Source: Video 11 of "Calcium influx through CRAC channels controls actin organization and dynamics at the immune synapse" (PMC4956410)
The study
The authors let human Jurkat T cells spread on anti-CD3-coated coverslips, which mimics an immune synapse, and use live imaging to test what calcium entry does to actin there.

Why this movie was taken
To follow where labelled actin monomers are incorporated into filaments. Cells express F-tractin-P-tdTomato (a filamentous actin marker, used to choose cells and regions) and photoactivatable GFP-actin, which fluoresces green only after a 405-nm pulse (100 ms). The pulse was aimed at the central actin-depleted zone, where most actin is expected to be monomeric. Two different cells are shown side by side, labelled in the frames 0 Ca (left, no extracellular calcium) and 2 Ca (right, 2 mM); the printed caption gives the opposite order, so follow the labels. Cells spread in 0.5 mM calcium and were switched to these solutions about 1.5-2 min before photoactivation. The pseudocolour appears to be GFP-actin intensity (black/blue low, red high). TIRF, near the coverslip only; images every 0.5 s, played 3.5x; no clock. Scale bar 5 µm.

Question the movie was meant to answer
After photoactivation, where and when does GFP-actin signal appear across the contact area, and does this differ between the two calcium conditions?

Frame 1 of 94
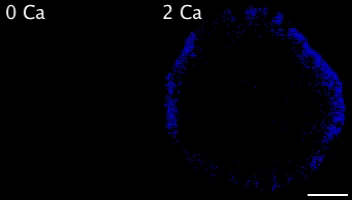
A Jurkat T cell pressed onto anti-CD3 treats the coverslip as an antigen-presenting cell: T-cell receptor signalling drives branched actin assembly at the spreading edge. In synapses generally, filaments grow with their barbed ends toward the edge membrane, flow inward and are taken apart, returning monomers to the cytosol and leaving a centre poor in filaments. Receptor signalling also empties calcium stores and opens CRAC channels in the plasma membrane, so removing external calcium should cut off sustained calcium entry. Photoactivating GFP-actin in the centre will tag mostly monomers. Because these diffuse across the cell in seconds, lasting signal should mark where filaments capture them, and the test is whether calcium entry changes that place.

At this moment the cell in 2 mM calcium carries weak GFP-actin in a broken rim about 23 µm across, strongest along two opposite flanks, around a nearly empty interior. No central burst is visible, so this probably precedes the pulse; the rim would then be actin already photoconverted at low level and built into edge filaments, or some bleed-through from F-tractin. The calcium-free cell shows nothing above the display threshold, which means little activated GFP-actin, not absent filaments. The unequal baselines mean later signal must be judged against each cell's own start.

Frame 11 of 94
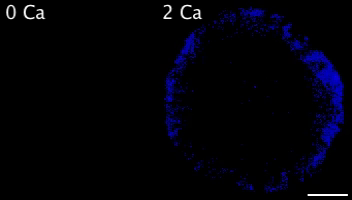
The edge actin of the cell in 2 mM calcium is being locally rearranged rather than sitting as a fixed ring. Over roughly 5 s, if each frame is one image, the long continuous band on its brighter flank breaks at its upper shoulder, where the labelled margin draws in by about 1 µm. Just below the break, GFP-actin gathers into a thicker, denser patch, while the opposite flank keeps its place. Such changes are typical of a lamellipodium that stalls and folds back in one sector while its neighbour stays extended. Rearward flow of filaments, or the edge lifting out of the TIRF field as a ruffle, would look similar, and the marker alone cannot separate them.

The centre stays nearly empty and the calcium-free cell stays below threshold, so there is still no sign of the pulse. These edge changes are therefore baseline behaviour and should not be counted later as monomer incorporation.

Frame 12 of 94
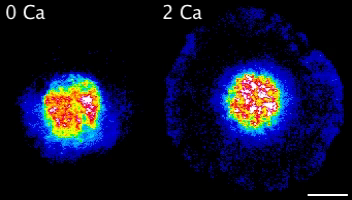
The 405-nm pulse has now switched on GFP-actin in the centre of both cells, so the tracking of monomers starts here. Each cell gains an intense central pool about 7 µm across within one frame. That is far too fast for assembly or flow, so the bright core shows mainly where the light fell, not where filaments are growing.

A dimmer halo already reaches a few micrometres beyond each core, the distance free actin monomers could diffuse in about half a second, though stray activating light could add to it. In 2 mM calcium the halo is fairly even, and the edge band rises only as much as the faint haze now crossing the interior, so there is no clear sign yet of capture there. In the calcium-free cell the core is angular and notched and the halo lopsided. Some activated actin there may already be in filaments, or organelles and uneven adhesion may exclude it from the TIRF layer. Only what persists as the pool disperses will separate these.

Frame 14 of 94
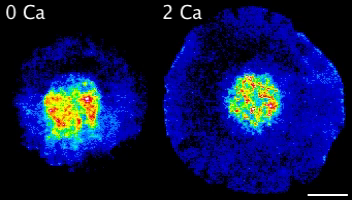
Free actin monomers are spreading out of the activated centre, and in 2 mM calcium some are already being captured at the cell edge. Over about 1 s this cell's core dims and its halo flattens into a faint signal across most of the interior, while a thin GFP-actin line appears along the outermost margin of both flanks. The line is brighter than the cytoplasm behind it, which diffusion alone would not produce. Monomers are probably adding to barbed ends at the edge membrane, though the older edge band contributes some signal.

The calcium-free cell also fills outward, revealing a footprint about 16 µm wide, but its signal stays diffuse and patchy with no edge line yet. A faint arc lies beyond a dark gap above its core, perhaps early capture or closer contact with the glass.

Both cores keep their outline and several bright patches in place, so part of the activated actin is slow to move, probably already in filaments. The centre is therefore filament-poor, not filament-free.

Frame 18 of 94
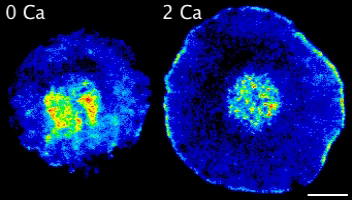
In 2 mM calcium, the cell edge has become the main site where new filaments trap the released monomers. Over about 2 s the thin GFP-actin line strengthens along both flanks and extends around most of the perimeter, including sectors with little signal before the pulse, so the older edge band cannot explain it. Monomers crossed some 8 µm within seconds, which fits diffusion; rearward flow is far slower and runs inward. The interior stays dim as the edge brightens, so few monomers are retained on the way, as expected if growing barbed ends are concentrated at the edge membrane.

Without external calcium, actin is captured in a more scattered way. Faint patches build up beside and beyond the core, with only short bright stretches at the margin. Some of these patches could still be diffusing monomer or closer contact with the glass. This cell's core also fades less and keeps its angular blocks, so more of its central actin is probably already in filaments.

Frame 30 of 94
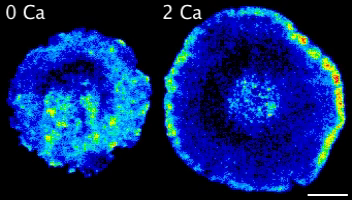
In 2 mM calcium, edge filaments are now being carried inward as new ones assemble behind the membrane. Over about 6 s the thin GFP-actin line becomes a beaded band about 1.2 µm deep, while most of the outer margin barely moves. The band's inner border advances at roughly 0.1 µm/s and bright patches within it move inward at about 0.05-0.08 µm/s, close to the 0.07-0.08 µm/s measured for retrograde flow in other T cells on anti-CD3 (PMC6426652). Polymerization is probably balanced by flow rather than driving spreading. Continued monomer capture slightly behind the edge could add depth.

The core in this cell fades in place, its small bright spots neither spreading nor streaming outward, as expected if central filaments slowly disassemble and release monomer. Bleaching is probably minor, because the total signal over the contact rises meanwhile.

Without external calcium, incorporation is spread through a broad outer zone rather than along a line. The core also fades substantially, while a zone about 3.5 µm deep brightens and gains new puncta within a nearly fixed footprint. Simple diffusion should even out rather than build such patches, so scattered filament assembly in this zone is now the likelier reading, although uneven contact with the glass may shape the dark arc.

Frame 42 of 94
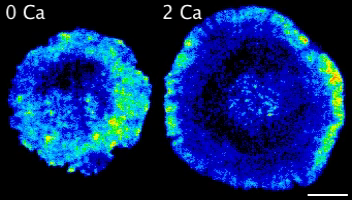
In 2 mM calcium, labelled edge filaments keep moving inward while most of the margin holds its position. Over about 6 s the GFP-actin band deepens from about 1.2 to 1.6 µm at half height and its brightest stretches dim, yet the label summed over the outer 2 µm hardly changes. The dimming therefore fits flow spreading the first burst inward, with new capture roughly replacing whatever is lost. No clear unlabelled strip opens outside the band, so some labelled actin is probably still being added at the membrane. A dimly labelled stretch of margin beside the bright flank draws in by about 0.4 µm, whereas at one shoulder the band thins behind a margin that stays put.

This cell's core loses its diffuse signal, but small puncta persist in place, so they are probably slowly exchanging actin structures.

Without external calcium, label leaves the core and builds up in a broad outer zone about 4 µm deep, strongest along one flank. Several bright patches there barely move, which hints at weak inward flow. Incorporation in this cell therefore favours a wide periphery, and the fading core mostly reflects the pulse.

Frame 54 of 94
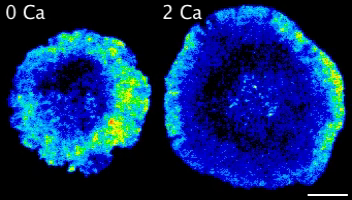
Without external calcium, the cell keeps moving actin from its centre into a broad outer zone. Over about 6 s the remaining central signal fades, especially on the side where it had merged with the periphery, while one flank brightens and the zone resolves into a nearly complete ring 3-4.5 µm deep. Gain at the flank means labelled actin is still arriving there, probably monomer released from the core and recaptured by filaments. The total signal near the glass also rises slightly, so some label probably arrives from higher in the cell. Bright patches again stay roughly in place, so the ring sharpens mainly by capture and central loss, with no clear inward flow.

In 2 mM calcium, the edge band becomes smoother and slightly deeper, about 1.8 µm at half height. Its hottest stretches dim while the label in the outer 2 µm stays nearly constant, as expected from continued inward flow with continuing capture. The thinned shoulder refills with label, so that gap was local and reversible, while the opposite shoulder loses edge signal and the dim stretch of margin draws in by about another 0.4 µm. Central puncta become fewer without travelling outward, consistent with turnover in place.

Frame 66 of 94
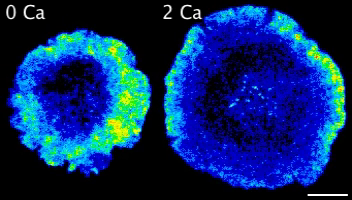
Both cells are approaching a steady distribution of labelled actin, about 27 s after the pulse. In 2 mM calcium, the peripheral GFP-actin band has stopped deepening: faint label reaches 2-3 µm inward, and the half-height depth falls slightly, from about 1.8 to 1.6 µm. Inward flow is therefore probably now offset by filament disassembly at the band's inner border. The outermost margin remains bright with no unlabelled strip, so recycled labelled monomer is probably being added there again. At one shoulder, small sectors of margin extend by about 0.2 µm on either side of a dent that holds its position and stays bright, a further hot spot forms beside it, and a narrow cleft more than 1 µm deep opens in the label nearby; local folding or compaction could concentrate actin there without new assembly.

This cell's central puncta stay in place but fade unevenly: one cluster largely disappears while an elongated streak persists, favouring independent turnover over uniform bleaching.

Without external calcium, residual label keeps leaving the centre, sharpening the ring's inner border. The broad ring and its bright flank patches hardly move, again showing no clear inward flow.

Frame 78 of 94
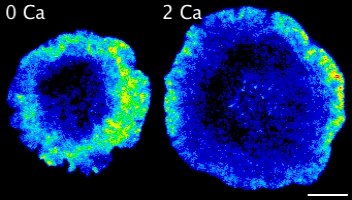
In 2 mM calcium, filament assembly at the edge continues while the margin is locally reshaped, so the steady distribution hides ongoing turnover. About 33 s after the pulse, GFP-actin still peaks close to the outer membrane, and the band remains roughly 2-3 µm deep. Continued addition of recycled labelled monomer, balanced by inward flow and disassembly, would explain this. The dented shoulder becomes two bulging lobes separated by an indentation as the margin on either side extends by about 0.2-0.4 µm, and the narrow cleft nearby partly fills in. The lamellipodium therefore probably extends and withdraws in small independent sectors.

This cell's central puncta weaken in place. Even the persistent streak flickers and is finally dimmer, consistent with slow turnover, although slight focus change could contribute. Bleaching alone is unlikely, because the total signal over the contact does not fall.

Without external calcium, the ring stays broad and the footprint nearly fixed. Its brightest flank patches lie well behind the margin, unlike the edge-weighted label in calcium. One patch may shift slightly inward, so slow flow cannot be excluded.

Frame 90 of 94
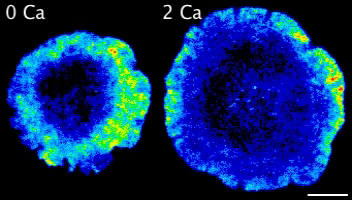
About 39 s after the pulse, the two cells still hold different patterns of labelled actin, and only local reshaping of the edge continues. In 2 mM calcium, the notch between the two lobes sharpens as its base draws in by about 0.4 µm, narrow clefts divide the neighbouring margin, and the opposite edge becomes more scalloped. The lamellipodium is therefore probably still extending and withdrawing in separate sectors. GFP-actin concentrates beside the notch, where folding could pack filaments without new assembly. The band stays about 2-3 µm deep and labelled to its outer margin, as expected if assembly there balances flow and disassembly.

This cell's central streak brightens by about a fifth and then falls back, and its neighbours flicker in place. These structures may be exchanging actin or shifting slightly in the TIRF field, but the changes are close to the noise.

Without external calcium, the broad ring, its flank patches and the footprint barely change. Calcium entry may thus focus assembly at the edge membrane and support inward flow, but this is one cell per condition, with different sizes and baselines.

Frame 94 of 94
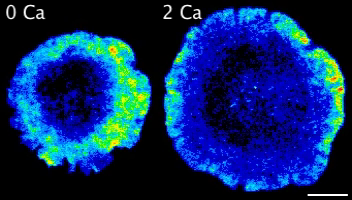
Neither cell changes its actin pattern over these last 2 s, about 41 s after the pulse. With calcium, the lobes, clefts and edge-weighted band persist; without it, so do the broad ring and its flank patches. The central puncta in calcium still flicker in place, and the streak dims and recovers between successive images. Much of that flicker may be noise near the display threshold, so it is weak evidence for actin exchange, although the structures themselves persist.

Overall, monomers released in the centre were captured within seconds in a thin line at the edge membrane in 2 mM calcium, where label reached its plateau about 7-10 s after the pulse, and it then spread inward. Without external calcium they built up more slowly, over about 25-30 s, in a wide peripheral zone with little visible flow. That cell is smaller, so a longer diffusion path cannot explain its missing edge line. Calcium entry probably helps concentrate barbed-end growth at the membrane, but one cell per condition cannot establish this.

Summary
T-cell receptor signalling builds branched actin at the edge of the contact, and filament disassembly feeds monomers back to be reused. About 5.5 s into the movie (frame 12), the pulse lit GFP-actin in the centre of both cells. In 2 mM calcium, freed monomers crossed about 8 µm and entered a thin line at the edge membrane within 1 s, reaching most of the perimeter by 3 s. The label then deepened inward at about 0.05-0.1 µm/s, to 1.2 µm at half height by 9 s and about 1.8 µm by 18 s, close to retrograde flow measured in other T cells on anti-CD3 (0.07-0.08 µm/s, PMC6426652). The band then stopped deepening, with faint label to 2-3 µm and a nearly constant amount of label in its outer 2 µm from 9 s on, probably with assembly balanced by flow and disassembly, while the margin folded locally. Without external calcium, the core dispersed more slowly and label gathered in scattered patches. These resolved into a ring 3-4.5 µm deep by 21 s, with little visible flow. Both patterns lasted to 41 s. Both centres ended poor in label, so this cell probably keeps a filament-poor centre for minutes without calcium entry.

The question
The movie answers where and when clearly for these two cells, but only partly answers whether calcium causes the difference. In 2 mM calcium, GFP-actin appears first at the outermost margin (frames 14 and 18), then extends inward (frames 30-48). Without external calcium, it appears diffusely, with only short bright stretches at the margin (frame 18), and builds a broad peripheral zone (frames 30-66) that persists to frame 94. Calcium entry probably helps confine barbed-end growth to the edge membrane. The study's other movies support this within single cells: Abi1, a subunit of the WAVE complex that activates Arp2/3, leaves the edge when calcium is removed and returns with it (Video 12), and activated actin at the edge disperses more slowly without calcium (Video 10). The limits here are one cell per condition, different sizes and adhesion, an edge signal before the pulse only in calcium (frame 1), and low-level signal that can include free monomer. Bleaching is unlikely to shape the patterns, because total signal over each contact does not fall below its level just after the pulse.

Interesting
1. Small central puncta outlast the diffuse pool in 2 mM calcium, and a few remain at 41 s without moving. They are concentrated where the pulse fell, so the light probably labelled them in place. They could be stable actin structures in the depleted zone, or actin on organelles. WASP-dependent foci are less likely: one study saw them in primary T cells but not in Jurkat cells (PMC6898998). I am fairly sure they persist, but not of their identity, since their flicker lies near the display threshold. Co-imaging endosome markers, WASP and Arp2/3, or blocking Arp2/3, would help.

2. The sectors brightest before the pulse in calcium also capture most label afterwards, so some may keep more growing ends for tens of seconds. Confidence is moderate; membrane folding or closer adhesion could contribute. Imaging Arp2/3 or WAVE2 with a membrane marker and a second pulse would test it.

3. The margin in calcium notches, splits into lobes and draws in by up to about 1 µm in one stretch, while most of the calcium-free footprint moves less. Calcium may support local cycles of extension and withdrawal. Confidence is low with one cell each; restoring calcium to the same cell, with and without CRAC or myosin II inhibition, would test this.

